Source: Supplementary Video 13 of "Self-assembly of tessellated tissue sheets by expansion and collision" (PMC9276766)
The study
The authors grow epithelial cell sheets of chosen shape, density and cell type in silicone stencils on collagen IV-coated plastic, remove the stencils, and film how neighbouring sheets interact over one to three days.

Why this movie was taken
It is the same-cell-type reference for experiments pairing different human breast lines (MCF10A, MCF7, MDA-MB-231). Both rectangular sheets are MCF10A, a benign human mammary epithelial line, with no drug treatment mentioned. Before seeding, each population was labelled with a different CellBrite membrane dye (red or orange), shown here as magenta and green; which dye has which colour is not stated. Grey is phase contrast. The dye only marks the sheet of origin and is diluted as cells divide and spread, so unlabelled-looking cells can still belong to a sheet. Single panel, magenta sheet left, green right, bare substrate black at the start. 4x objective, one frame every 20 min, printed clock 0 to 2160 min (36 h). Scale bar 1000 µm.

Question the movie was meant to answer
How do two sheets of the same cell type behave over time, at their edges and with respect to each other?

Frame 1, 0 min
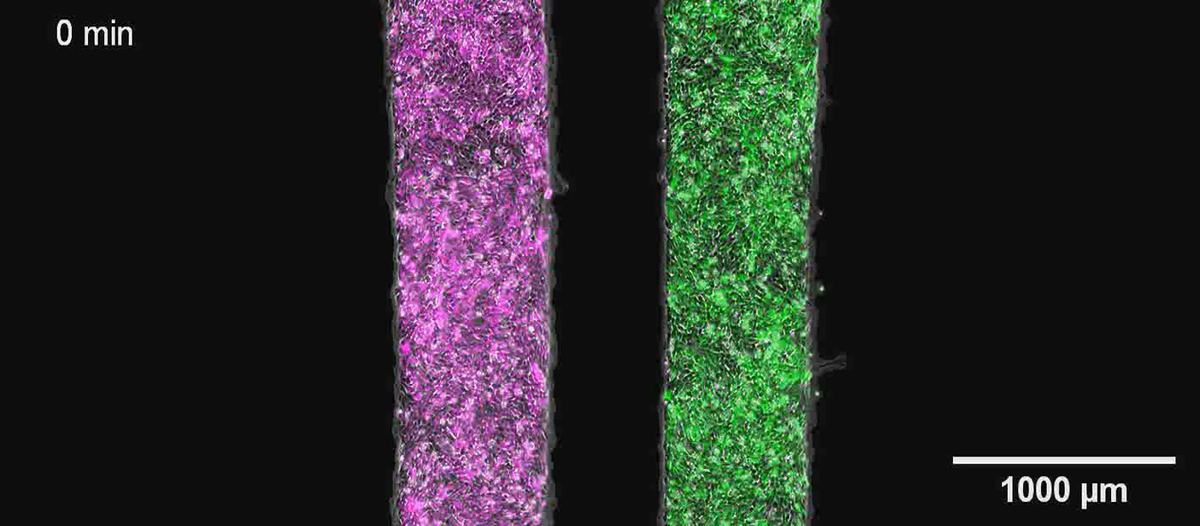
Two epithelia made of the same MCF10A cells sit as separate strips, each about 0.7 mm wide, across roughly 0.5 mm of bare collagen IV-coated plastic. In MCF10A and similar epithelia, cells grip the matrix through integrins and each other through E-cadherin junctions tied to actomyosin, so a sheet moves as a connected layer. While confined, neighbours restrain one another. A free edge usually lets border cells extend Rac- and Arp2/3-driven lamellipodia and pull followers outward, while division supplies more cells. Each strip has two kinds of edge: an outer one facing open substrate and an inner one facing its twin. The experiment asks how those edges advance and, if the sheets meet, whether matched cells stop, push, mix or join. The dyes report only sheet of origin.

At this moment the stencil constraint has recently been lifted and the tissues still hold its shape. Cells are tightly packed, with nearly straight borders and no contact between sheets. Dye varies from cell to cell, probably through uneven uptake. A thin, faint grey fringe along the edges, with a few local protrusions, suggests that border cells have already begun spreading flat lamellipodia, though phase halo may contribute to it.

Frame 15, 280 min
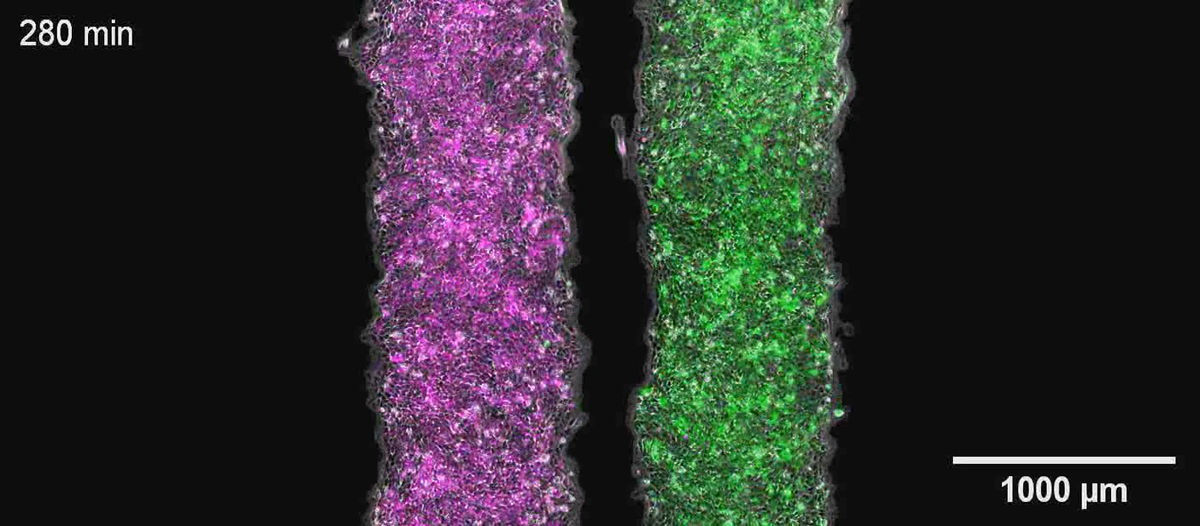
Both sheets are now expanding as connected tissues, led by border cells crawling onto bare collagen. Each strip has widened from about 0.7 to 0.9 mm and the gap has shrunk to roughly 0.3 mm, so every edge has advanced on the order of 100 µm, or about 20 µm/h. Inner and outer edges move at similar rates, giving no sign that the sheets sense each other across the gap.

The thin fringe noted at the start has become a broad, ruffled skirt, supporting the lamellipodia reading. The straight stencil border then turns scalloped, probably because some border cells pull harder than their neighbours. Just behind, cell outlines look more open and the dye fainter than in the interior, consistent with flattening cells spreading their label thin. Spreading probably accounts for much of this early growth, with some contribution from division.

One cell leaves the group. In the first 80 min a dye-bright cell at the first sheet's inner border fans out a lamella and steps off the edge; from 220 min an elongated cell with the same dye lies against the second sheet's inner border, at nearly the same level. It is probably the same cell, having crossed about 200 µm alone, though the crossing itself is not seen because bare ground is blanked and detached cells disappear with it. The sheets themselves have not touched.

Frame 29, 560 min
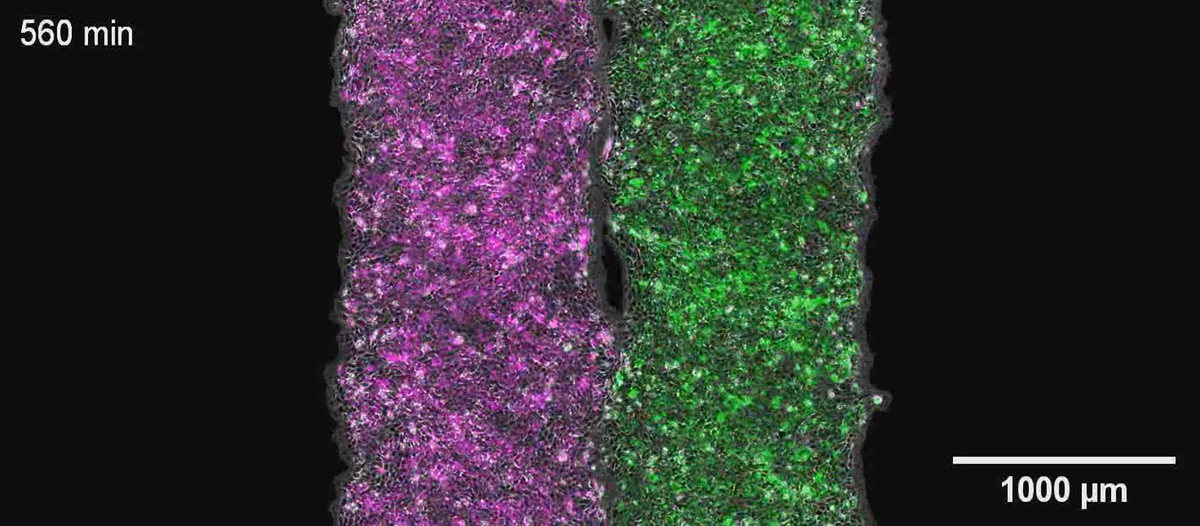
The two epithelia have met and are closing the space between them, while their outer edges keep crawling outward. Each sheet has widened from about 0.9 to 1.2 mm, so edges now advance at about 30 µm/h, up from 20, probably because more rows of followers have been mobilised. Outer edges gain about as much as inner ones, so migration needs no neighbour.

The sheets touch first between 440 and 460 min, at the lone elongated cell and where a bulge of one border meets the other, and contact then spreads along the line. A lagging concave stretch is among the last slits left open; cells behind it lie parallel to the edge, perhaps under an actin cable. Where sheets touch, I see no overlap or recoil and the dyes stay largely apart, suggesting mutual arrest, probably with new E-cadherin contacts.

The elongated cell, which carries the first sheet's dye, stays at the second sheet's inner edge and bridges the narrowing gap. It got there before the sheets met, so it is not evidence of mixing; nor is a small rounded body with the second sheet's dye that has ridden within the first sheet, a fixed way behind its border, since about 180 min.

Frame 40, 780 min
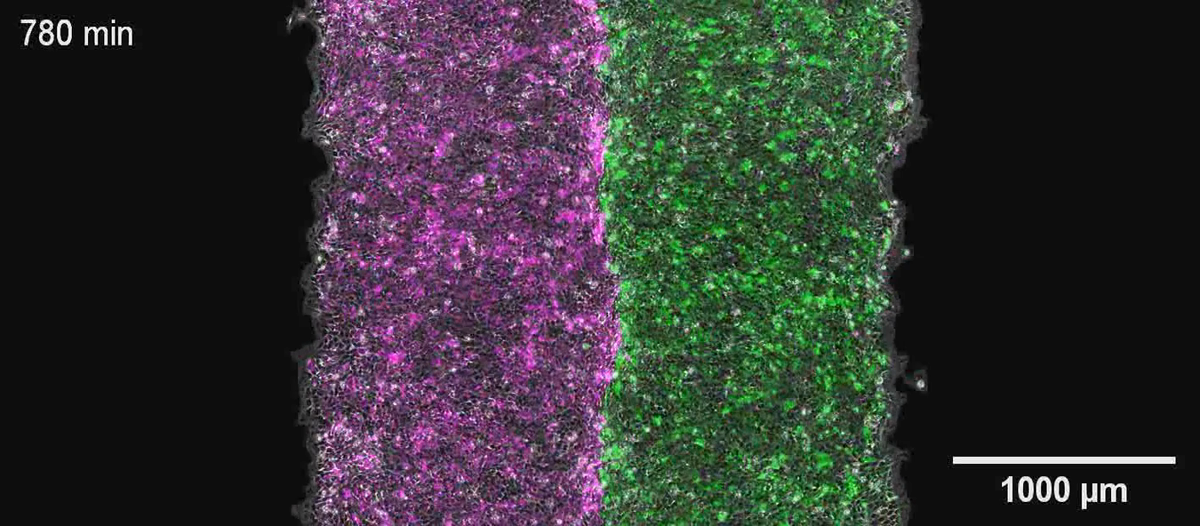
The two epithelia have sealed into one continuous layer. The last slits close between about 600 and 680 min, and the first sheet's border reaches the lone cell carrying its dye, which is taken back on its own side of the line. The seam then stays nearly still, keeping its gentle bulges, so neither sheet is visibly displacing the other, as expected for matched partners. The dyes still meet at a sharp line, showing that contact has not produced detectable mixing.

From about 700 min, both dyes brighten along the seam relative to the interior, where the borders had been faint and flat. Followers keep coming after the fronts have stopped: cells a few hundred micrometres back still move toward the seam at about 15–20 µm/h on both sides. Border cells have therefore probably become narrower and taller. Arrest seems to lead to compaction; local piling up is possible but not resolved here.

Outer edges advance about 130–140 µm, or 36–39 µm/h, with ruffled, scalloped fronts, so contact has not slowed the free sides; they still gain speed. Much of the interior dims relative to the seam, consistent with continued thinning and division.

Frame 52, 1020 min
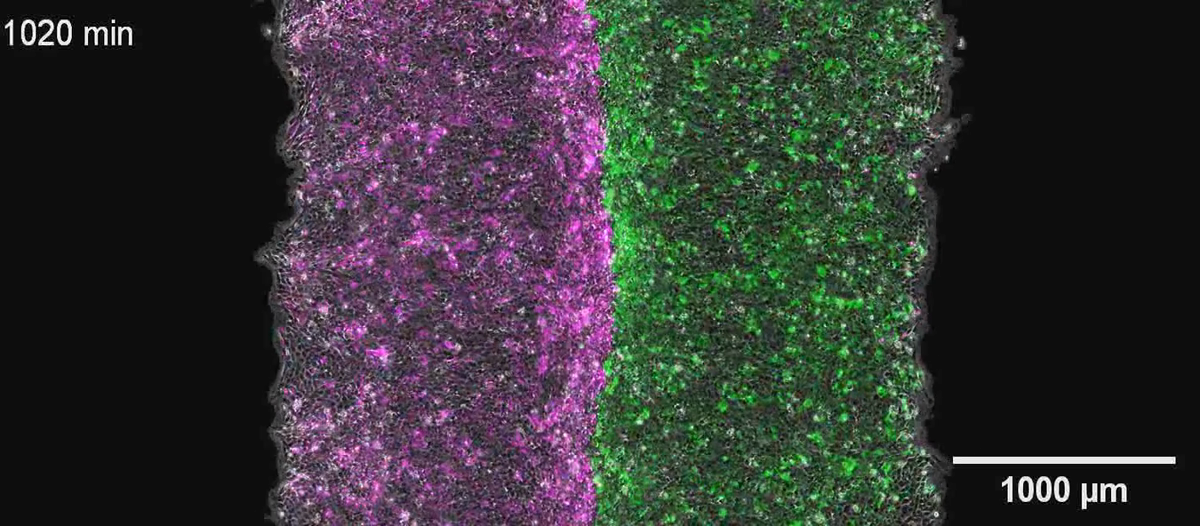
The sealed tissue is compacting at its middle while its free sides keep migrating outward. On both sides, cells within several hundred micrometres of the seam still move toward it, but ever more slowly: those 100–400 µm away approach at about 13 µm/h at the start of the interval and under 5 µm/h at its end. The dye-bright zone meanwhile deepens to roughly 200–250 µm in each sheet, so crowding includes many follower rows, not just the former border cells noted earlier. Followers probably arrive and slow behind already stalled neighbours, a jam spreading backward from the seam. Thinning elsewhere sharpens the contrast.

The seam stays sharp, without visible mixing. On average it shifts about 20 µm toward the first sheet, and up to 50–60 µm at single bulges, while remaining close to the tissue's midline, consistent with near-balanced pushing.

Outer edges advance about 140 µm, or 35 µm/h. Cells nearly 400 µm behind each front move outward about 90 µm, whereas those some 750 µm behind make little net progress either way. Cells well back therefore follow the front, probably drawn through cadherin junctions or steering their own crawling outward. Each sheet thus flows two ways, its outer half toward open ground and its inner half into the crowded seam.

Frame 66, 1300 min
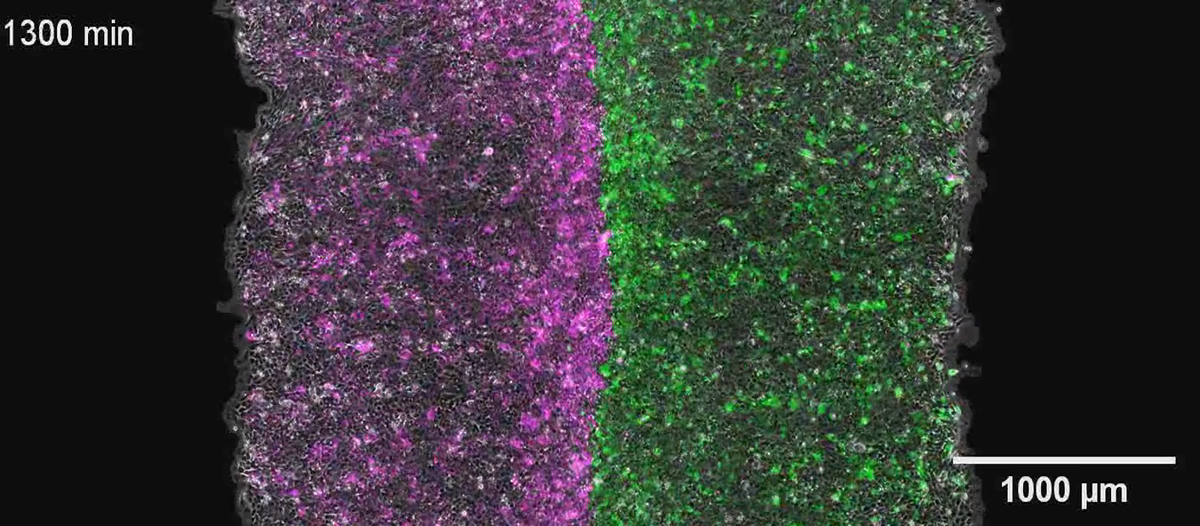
The fused tissue switches from compacting at its seam to stretching outward from it. Cells 100–400 µm from the seam, which had been moving toward it, come to rest at about 1000–1100 min and then drift away, reaching about 5–10 µm/h on the two sides. The dye-bright flanks deepen to roughly 300 and 250 µm, yet their enrichment over tissue farther out peaks near 1150–1250 min and then slips. The later widening is therefore probably a crowded band being drawn open, not more cells jamming into it. Traction from the free borders may now reach the centre through cadherin junctions; in freely expanding MDCK sheets, outward motion also spreads inward from the edge (PMC7498264).

Each free edge advances about 170–185 µm, nearly 40 µm/h, taking the total width from about 3.0 to 3.3 mm, so the seal still imposes no visible cost on the free sides. Speed drops with depth: cells 450 µm behind the front move roughly 70–110 µm and those 900 µm behind only about 30 µm, so the cells between are spread over more ground, with division probably helping to fill the area.

At the first sheet's free edge, the pointed protrusion where cells converged has been absorbed as neighbours caught up, suggesting that leading positions are temporary. The seam stays sharp and shifts no more than about 20–30 µm: matched cells still neither mix nor visibly displace one another.

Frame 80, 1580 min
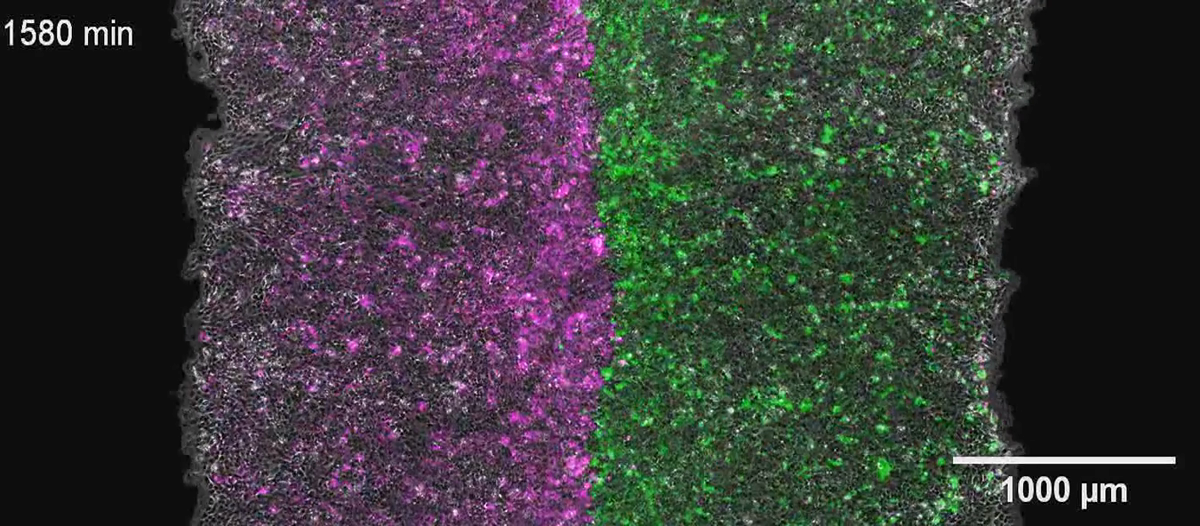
Outward migration is stretching the fused tissue steadily on either side of a stationary centre. Both free edges gain about 170–215 µm, around 40 µm/h, taking the total width from about 3.3 to 3.7 mm.

In both sheets, motion fades with depth. In the first, a dye-bright border cell advances about 200 µm with the front, cells 140 µm behind move about 160 µm, and those 550 µm behind mostly 50–80 µm. Behind the edge, some cells now form elongated streaks pointing roughly outward, consistent with tension passed through cadherin junctions, though followers may also polarise their own crawling. Rounded, phase-bright cells appear briefly among them, possibly dividing or being extruded.

Pointed protrusions at this edge come and go within about an hour, yet the bright border cell stays at the front throughout: exaggerated leading shapes are temporary, border membership need not be.

The seam remains sharp and essentially fixed, but the crowding beside it is easing. Cells on both flanks move away from the line at about 5–10 µm/h, and the dye-bright bands broaden to roughly 350 and 325 µm while losing contrast with the tissue farther out. In the first sheet the enrichment falls from about 2.7-fold to 1.6-fold. The jam built after contact is thus probably being pulled apart from its outer side.

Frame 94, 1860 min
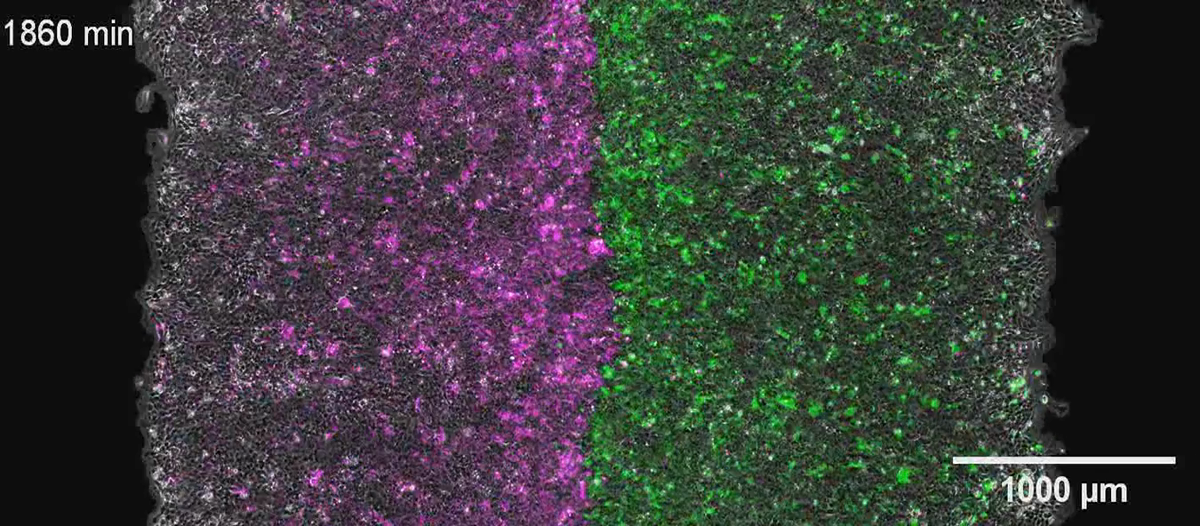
The fused tissue keeps stretching from its stationary seam, with most of the stretch in the outer part of each sheet. Each free edge gains about 200 µm, just over 40 µm/h, bringing total width from about 3.7 to 4.1 mm. Followers respond in graded fashion: cells about 550 µm behind either front move roughly 90 µm, those 750 µm behind about 65 µm, and those 900 µm behind about 50 µm. At the first two depths this is some 10–20 µm more than in the previous interval, so outward motion recruits rows modestly, probably as tension passes inward through cadherin junctions. Close to the seam the trend is opposite. Cells within 300 µm of it slow to about 3–6 µm/h, perhaps because the pulling fronts are now some 2 mm away.

Behind the first sheet's front, the dye-bright cluster draws into streaks and fades, consistent with stretching and division diluting its label. The bright border cell still leads, advancing about 190 µm. Nearby, rounded cells loosen from the border on thin bridges; some vanish between frames, which may only mean that they detached, because isolated cells on bare ground are not displayed.

The dye-bright flanks keep fading into the rest of the tissue as crowding eases. The seam stays where it is, still without visible mixing, though its outline grows slightly more ragged at the scale of single cells.

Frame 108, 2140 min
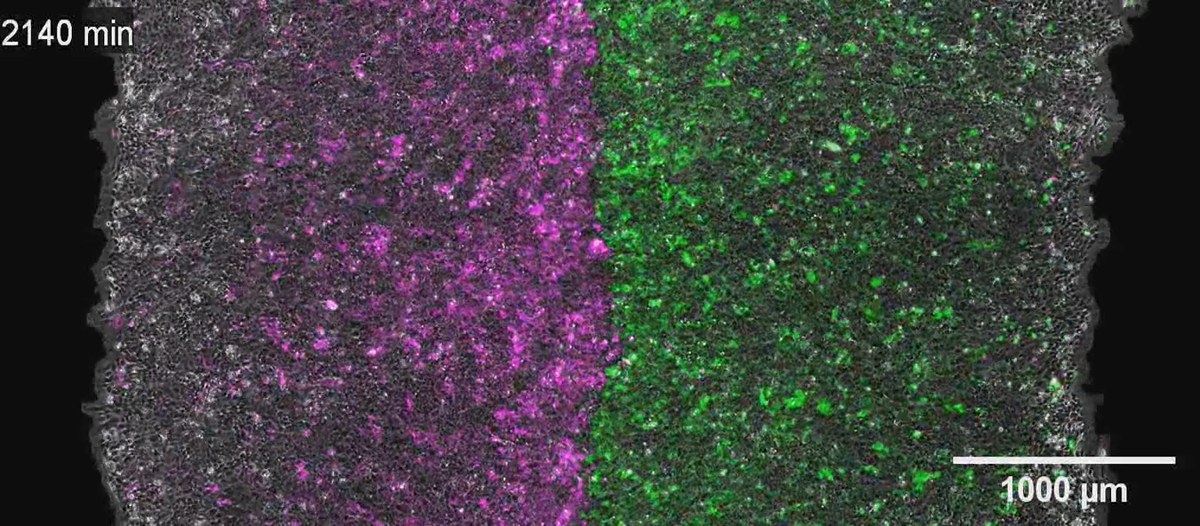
The fused MCF10A tissue ends as it has run for many hours, crawling outward at both free edges around a stationary, unmixed seam. Each edge gains about 195–210 µm, just over 40 µm/h, and total width reaches about 4.5 mm. The dye-marked border cell keeps its place, advancing steadily by about 190 µm.

The depth gradient holds: cells 550 µm behind the fronts move about 90–100 µm, those 750 µm behind about 70 µm and those 1 mm behind about 50 µm, whereas cells within 300 µm of the seam creep at only 2–4 µm/h. The moving belt therefore travels with the fronts and leaves a widening, nearly quiet centre.

Single cells leave this order. At a notch in the second sheet's free edge, a dye-bearing cell rounds up on a small lamella, slides off the border from about 2000 min and, once detached, is no longer displayed. About 1 mm behind the first sheet's front, one dye-bright cell drifts outward, then turns refractile near 2040 min, shrinks and nearly stops for the remaining 100 min, perhaps being extruded or dying, since mitosis is usually briefer.

The dye boundary, near the tissue's midline since closure, shows that matched sheets join without visible displacement or mixing. Crowding at the seam has largely relaxed, judging by dye contrast, while the free sides expand.

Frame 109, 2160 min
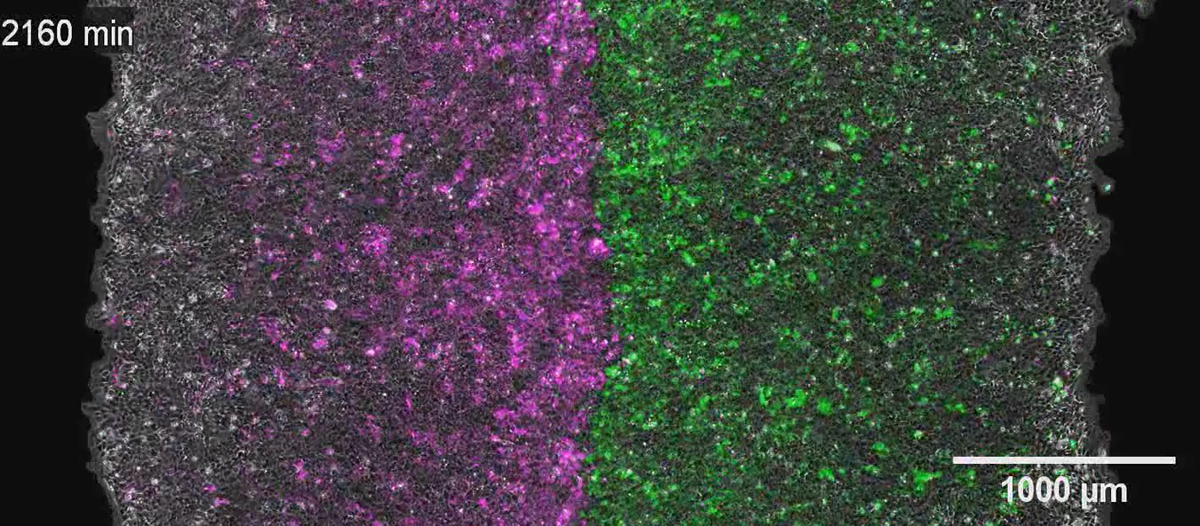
Over these last 20 minutes the joined MCF10A tissue barely changes overall. At roughly 40 µm/h, each free edge should gain only about 14 µm, and most of the front moves by about that. The one abrupt change is in the notch of the second sheet's free edge, where a lobe with a rounded, dye-bearing body at its tip stands about 50 µm ahead of the neighbouring border. It lies almost exactly where the cell that slipped off this border was last displayed about 100 minutes earlier. The lobe is therefore probably that loose cell being touched again by the advancing sheet and so returning to view, not a burst of lamellipodial growth; a single frame cannot show whether it will rejoin.

The seam and the deeper marked cells stay put, so the ending stands: an almost still, unmixed junction with motility concentrated at the free borders.

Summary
Released from confinement, two MCF10A sheets crawl over collagen as connected layers, border cells leading with lamellipodia and followers moving behind, probably coupled through cadherin junctions. Between 0 and 280 min all edges advance at about 20 µm/h, then at about 30 µm/h by 560 min. Inner borders first touch at 440–460 min and seal by about 680 min. The inner fronts then stop, while the outer fronts quicken to 35–40 µm/h and hold about 40 µm/h to 2160 min. Total tissue width, gap included, grows from about 1.9 to 4.5 mm. The middle passes through two phases. From closure to about 1000 min, followers on both sides keep moving toward the stalled seam and a dye-bright, probably crowded band builds up. At about 1000–1100 min the flow reverses: cells beside the seam drift outward, and from about 1250 min the band broadens and loses contrast as the crowding relaxes. Towards the free edges dye thins as cells spread and, presumably, divide. Outward motion falls smoothly with depth behind each front, and the tissue next to the seam grows quieter as the fronts move away. The outcome is one continuous tissue with a nearly still centre and motile margins.

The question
Matched sheets expand at similar rates, meet near the middle of the original gap, stop against each other and join, while their free edges keep migrating. Frames at 0 and 560 min show the advance and closure; 1300, 1860 and 2160 min show a sharp dye boundary that drifts by about 40 µm at most on average and stays within 20 µm of the tissue's midline. In the companion movie of MCF10A against MDA-MB-231, by contrast, the boundary travels about 340 µm between 700 and 2200 min. The movie answers clearly, at tissue scale, that neither sheet visibly displaces or mixes with the other. It answers only partly how they join: cadherin junctions, single-cell crossing and small overlaps are not resolved, and diluted dye could hide a few migrants. The one probable crossing, a lone first-sheet cell reaching the second sheet's edge, happened before contact and ended back on its own side. Detached cells on bare ground are blanked from view, so strays are undercounted. One pair cannot show how reproducible this is.

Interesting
1. The seam keeps its broad bulges from closure to 2160 min instead of straightening, and its outline grows slightly more ragged. The sheets may share low interfacial tension, with no contractile cable along the boundary. Crowding could have frozen its shape early, but the bulges persist after the dye-bright band relaxes, which weakens that idea. Confidence is moderate. Imaging E-cadherin and phosphomyosin, and laser-cutting the seam to measure recoil, would separate these.

2. By 2160 min a band several hundred micrometres wide behind the first sheet's front carries little dye, while the inner few hundred micrometres stay brighter. The flow stretches cells most in the outer part of the sheet, which would thin their dye there; division may add to it. The gradient is clear, its cause only partly so, and brightness is safest compared within a frame. A nuclear label, EdU and YAP staining would separate density from proliferation.

3. One dye-bright border cell stays at the front from at least 1300 min to the end, about 14 hours, while protrusions around it come and go and other cells slip off the border. Border membership may outlast any leading shape; one cell makes this tentative. Sparse nuclear labelling with tracking of many border cells, plus Rac activity imaging, would test it.

